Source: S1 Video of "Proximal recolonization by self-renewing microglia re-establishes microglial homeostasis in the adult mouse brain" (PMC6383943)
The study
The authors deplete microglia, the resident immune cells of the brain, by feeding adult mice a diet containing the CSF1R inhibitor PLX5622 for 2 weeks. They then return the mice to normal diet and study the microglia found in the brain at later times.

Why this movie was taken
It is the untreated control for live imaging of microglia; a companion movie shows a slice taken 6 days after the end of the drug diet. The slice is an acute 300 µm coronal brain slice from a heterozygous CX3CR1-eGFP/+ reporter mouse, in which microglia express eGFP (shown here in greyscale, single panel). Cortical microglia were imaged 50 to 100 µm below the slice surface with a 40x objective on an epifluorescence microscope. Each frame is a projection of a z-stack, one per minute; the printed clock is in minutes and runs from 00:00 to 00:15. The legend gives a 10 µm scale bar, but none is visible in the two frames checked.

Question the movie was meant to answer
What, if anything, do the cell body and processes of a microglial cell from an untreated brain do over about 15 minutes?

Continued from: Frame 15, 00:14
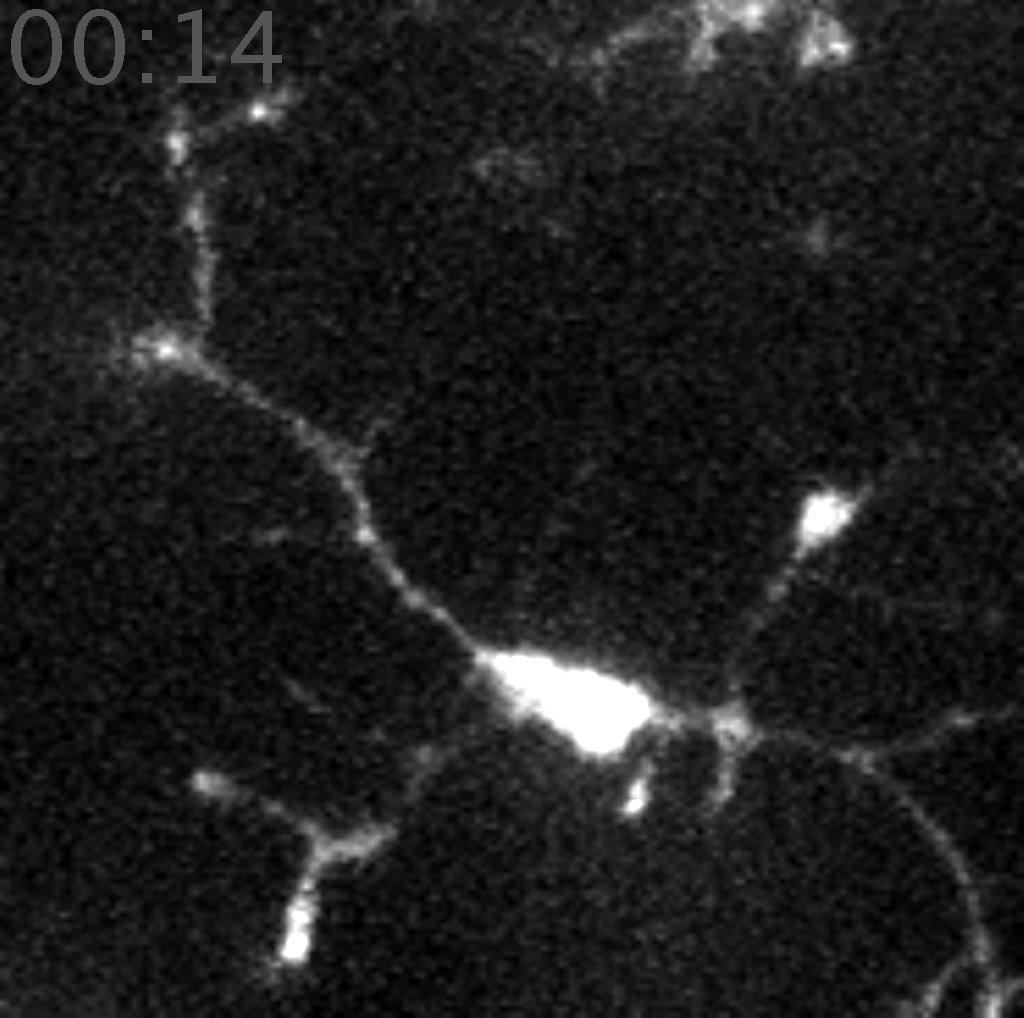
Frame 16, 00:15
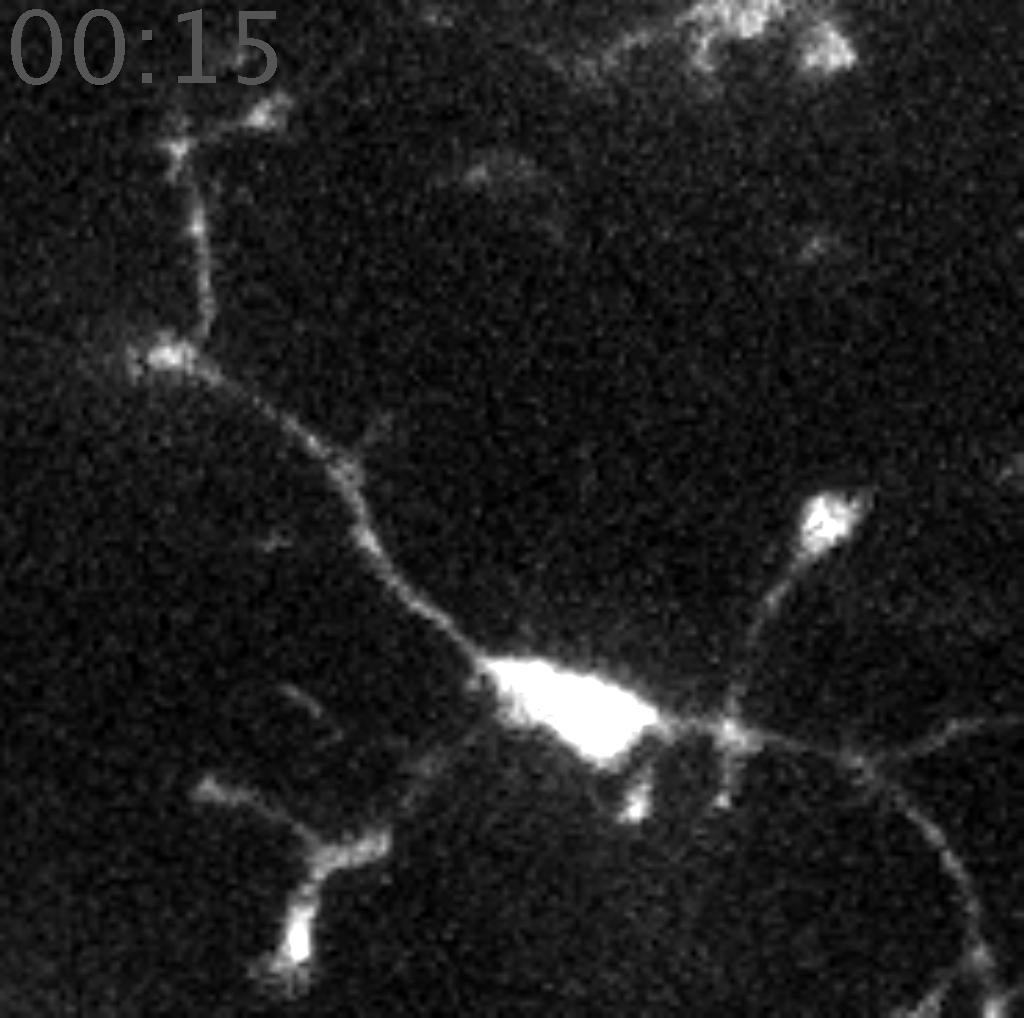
The microglial cell ends as it began in its overall plan: the soma is anchored and the cell ramified, with remodelling confined to its processes. The faint thread beside the opposite swelling is no longer clear after one minute, leaving a short point, so it was at most a very brief probe. The swelling also turns less even, while its stalk changes from beads to a smoother thread, perhaps as cytoplasm redistributes. The short process below the fork thins and gains a small terminal knob. On the lower arbor, the outer knob flattens into its shaft as the sister branch's foot spreads faintly at its end, partly undoing its earlier narrowing. The neighbour's lobed swelling stays dim-centred, so what it is doing remains open.

Over 15 minutes, this untreated cell exchanged small protrusions without a shared target, and its arbor lost some reach overall: the lower arbor's outer branch ends about a quarter shorter than it began and the segment above the soma is gone. Some other branches hold their brightness, so uniform bleaching does not explain the losses, though some processes may have shifted in depth. The behaviour fits baseline surveillance, probably driven by local actin turnover.

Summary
A cortical microglial cell surveys tissue from a fixed position. In other work, microglia constantly extend and retract their processes [PMC5783715] while somata in slices from young mice stay largely stationary [PMC13365027]; actin turnover is the likely driver. Here CX3CR1-driven eGFP shows a soma and primary branches that stay anchored from 00:00 to 00:15, while twigs and process ends change within minutes.

The lower arbor's outer branch lengthens by 00:02, holds, then draws back from about 00:05 to 00:15. Its sister's swollen foot narrows until about 00:06 and spreads faintly at 00:15. The swelling on the opposite side loses its outward twigs by 00:06; a possible thread at 00:14 is not clear a minute later. The thin upper branch grows a tip protrusion at 00:08, which fills by 00:09 and then dims as the other arm of its fork, faintly present from the start, brightens by 00:12. An isolated segment above the soma draws toward the soma and disappears between 00:09 and 00:14. Opposite changes coincide without a shared direction, so control is probably local. Some faint changes may reflect movement in depth.

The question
Over 15 minutes, the untreated cell's soma neither migrates nor rounds up, and its main branches persist, although some thin. Its fine processes repeatedly extend, retract and change thickness, with a modest net loss: the outer lower branch ends about a quarter shorter than it began, and the short process below the fork beside the soma fades throughout. The movie answers this clearly for soma stability and process remodelling: compare 00:00 with 00:15, and follow the outer lower branch through 00:00, 00:04, 00:08 and 00:12. It answers only partly for rates. Projection hides depth, faint twigs can leave the imaged volume, and no scale bar is visible. Bleaching could add a little dimming, but the stem of the lower fork keeps its brightness, so it is not the main cause. One cell in a cut slice cannot represent all untreated microglia, and actin activity is not shown.

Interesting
1. The swelling opposite the upper branch brightens by about a fifth as its twigs disappear, peaking at 00:05, and persists after they are gone. It may collect withdrawn cytoplasm and serve as a base for new protrusions. Confidence is moderate for persistence, low for function, since the only later thread is near the noise. Image membrane and F-actin reporters together in faster, deeper stacks, then inhibit actin assembly.

2. The detached process beside the lower arbor carries its bright spot at the outer end at 00:00 and nearer the soma at 00:08, while its total signal falls by more than nine tenths by 00:14, leaving a thin line at 00:15. The segment above the soma also shifts toward the soma as it vanishes. Both may be whole branches withdrawing, but movement in depth is equally possible. Confidence is high for the loss, low for its cause. Two-photon stacks with a membrane label could separate these.

3. A neighbouring process changes from a rod at 00:04 to a rounded bulb at 00:12 and a dim-centred, lobed end at 00:14 and 00:15. It may be sampling a structure, beginning engulfment or simply retracting. The shape change is fairly certain, its meaning is not. Label synapses, dying cells and lysosomes to test for contact or uptake.

